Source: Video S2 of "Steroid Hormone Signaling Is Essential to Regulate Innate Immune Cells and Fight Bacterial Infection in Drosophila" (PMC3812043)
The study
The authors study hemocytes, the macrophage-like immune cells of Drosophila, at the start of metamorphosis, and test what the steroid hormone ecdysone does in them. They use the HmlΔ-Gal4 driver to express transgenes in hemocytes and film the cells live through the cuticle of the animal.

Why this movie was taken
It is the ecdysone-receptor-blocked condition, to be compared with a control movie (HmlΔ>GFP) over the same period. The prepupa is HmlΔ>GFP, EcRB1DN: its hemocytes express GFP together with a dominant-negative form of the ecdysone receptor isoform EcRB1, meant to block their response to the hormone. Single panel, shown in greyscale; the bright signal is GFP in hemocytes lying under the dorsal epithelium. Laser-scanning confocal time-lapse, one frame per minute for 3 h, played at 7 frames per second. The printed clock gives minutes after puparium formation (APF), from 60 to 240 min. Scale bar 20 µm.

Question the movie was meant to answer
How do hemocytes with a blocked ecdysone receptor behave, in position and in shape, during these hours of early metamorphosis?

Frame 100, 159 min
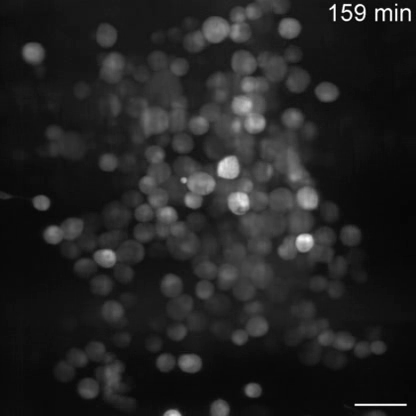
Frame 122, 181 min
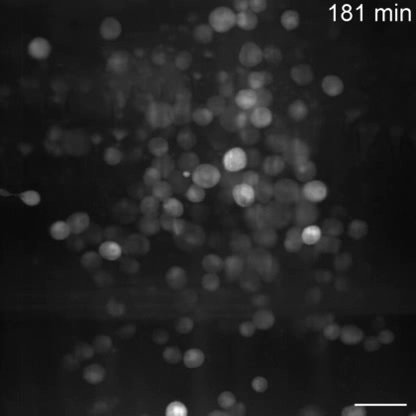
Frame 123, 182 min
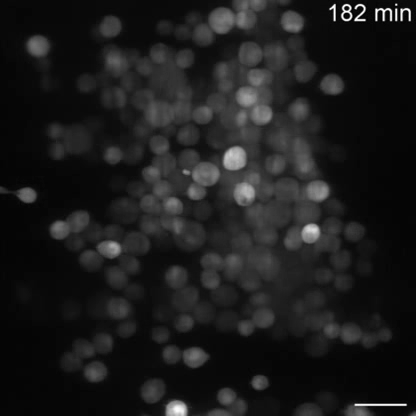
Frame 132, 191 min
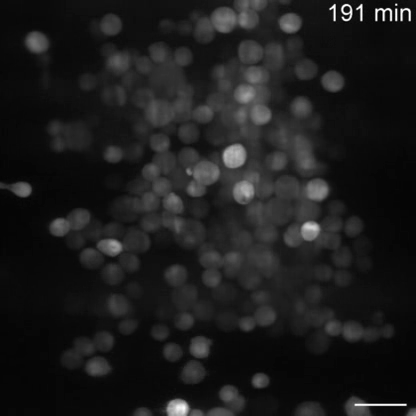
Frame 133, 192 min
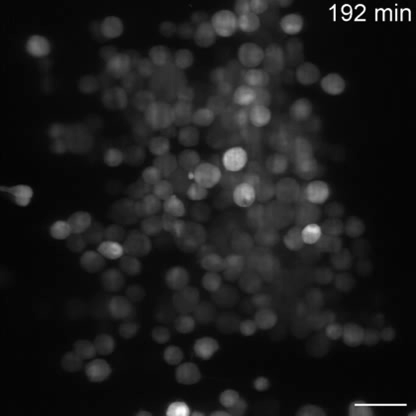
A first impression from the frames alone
One hemocyte shortens a long anchored link and moves outward while the rest of the patch stays still. Frames and notes: the teardrop-shaped cell keeps a thin link to a distal strand. From about 166 to 191 min its body moves smoothly toward that strand, against the shared drift, and the link shortens. It goes on outward to about 198 min, then fades. Established knowledge: shortening of an anchored process is usually actomyosin-driven, and the other hemocytes here show no such behaviour. Inference: this cell may have escaped EcRB1DN, or contraction and tail retraction may not need EcR, so that the block acts mainly on detachment and lamellipodial spreading. A second possibility is that the strand is a separate cell or a fibre that reels the hemocyte in. The strand itself also shifts outward, so an external pull remains possible.

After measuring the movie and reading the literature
One hormone-blocked blood cell drifts toward its tether
In a fly prepupa whose blood cells carry a block to the hormone ecdysone, one cell (1 of 146 tracked patches over that half hour) creeps about 9 µm toward a glowing strand as the visible gap between them narrows; residual movement and tailed shapes of such cells are already in the paper's figures, and the film cannot show what moves this cell.

The cause cannot be tested here: the film has one tethered cell, no depth information, no cytoskeletal or hormone-activity reporter and no cut of the link.

What is seen is real. At the flank of a sessile patch of hemocytes carrying an ecdysone-receptor block, 1 cell moves about 9 µm outward between 162 and 191 min, relative to two neighbours, while the patch drifts slightly the other way. It is the largest mover of 146 tracked patches in that half hour, 8.3 µm against a 95th percentile of 3.05. The gap to a GFP-positive strand narrows from 7.8 to 2.4 µm. By 177 min, before an acquisition change at 181/182 min, about 3.1 of those 5.4 µm had gone; the body also steps 1.4 µm in the frame of the change.

Several measurements go against a simple anchored contraction. The strand tip moves outward too. The cell's drift starts from about 134 min, before any shortening. Strand and cell later fade from the outer side, as if leaving the imaged depth. Nor is the tether constant: until 93 min the strand is a thick spindle with a visible gap to a small round body, and at 96-104 min they meet and appear to join, at frames where the whole picture also changes. They may be two cells or parts of one. After 204 min other patches move as far, though some of those tracks are probably slips.

Comparison is thin. In the control movie 1 tailed cell closed about 10 µm in 2-3 min. In the other EcRB1DN movie no such tether was found, but 1 tracked cell near the wound spread and moved about 24 µm in 8 min. Some EcRB1DN cells can therefore move, at least near a wound.

The paper calls these cells 'largely immotile' but plots a mean velocity near 0.36 µm/min, a few endpoints about 10 µm from the origin in the same time window, and process-bearing EcRB1DN cells. The speed here, 0.33 µm/min, is ordinary for that condition. Fig. 4F-H shows reduced, not absent, recruitment. The nearest other paper reports that some EcR-A dominant-negative hemocytes still migrate. The tether is not described in the passages read.

I judge a shape-changing hemocyte, or pair, most likely (50%), then external pull (25%) and depth effects (20%). Myosin contraction, escape from the transgene and EcR-independent retraction remain untested. It is a modest, single-cell exception to 'barely move'.

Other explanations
External pull by lateral tissue on strand and body, about 25%. For: strand tip moves outward; outward drift starts before shortening. Against: towing alone would not shorten the link; an isolated cell on the same flank does not follow, but it lies roughly 60 µm away, so this is weak.

Optical or depth effect as the main cause, about 20%; as a contributor after 181 min, near certain. For: background and intensity steps, one-frame body step, fading. Against: progressive motion and about 3.1 µm of shortening from 162 to 177 min, before the step.

Escape of this cell from EcRB1DN, 5% or less: no reporter; its bright GFP argues weakly against low driver activity (inference).

Phagocytosis or fusion at 96-104 min followed by retraction: cannot be separated from overlap in projection, because whole-frame changes occur at 33/34 and 37/38.

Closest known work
Nearest: PMC3863427 (opened, passages). EcR-A and EcR-B2 dominant-negative hemocytes lose ecdysone-induced motility, but for EcR-A DN 'some hemocytes were still capable of random migration'. Same: residual movement under EcR block. Differs: other constructs, mainly ex vivo, no tethered cell.

PMC3812043 (source, opened): same genotype and stage, non-zero velocity, process-bearing cells.

PMC3744071 (opened, passages): dorsal-patch pupal hemocytes need integrins; wild-type mean 2.77 µm/min; no EcR block.

PMC10560556 (opened, passages): pupal hemocyte heterogeneity, motile PSC-like cells touching plasmatocytes by filopodia; no EcR block.

PMC11802916 (abstract only): lamellar front and cortical rear actin networks in embryonic macrophages.

What is left as new: a description of one EcRB1DN cell nearing a GFP-positive strand as the gap narrows. No mechanism.

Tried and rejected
Whole-field drift as the cause: rejected, small and opposite in x. Repeated frames: none found by low frame difference. First reference trackers jumped to other objects and were replaced; the neighbour-pair track before about 110 min is noisy. Gap values in frames 37-46 (merged objects), in frame 121 (two-lobed) and after 192 min (strand fading) not used. 'No other cell moves': rejected for frames 145-181. Positive control: 1 tailed control cell in S1 moves about 26 px (10 µm) towards a large hemocyte in 2-3 min, drift not subtracted, and then stops short; so tail-led movement is detectable and was about ten times faster there. Merger by integrated GFP (frames 29-50): the body object rises while the separate spindle disappears, but whole-frame changes at the same frames prevent a conclusion; a reference cell also fluctuates.

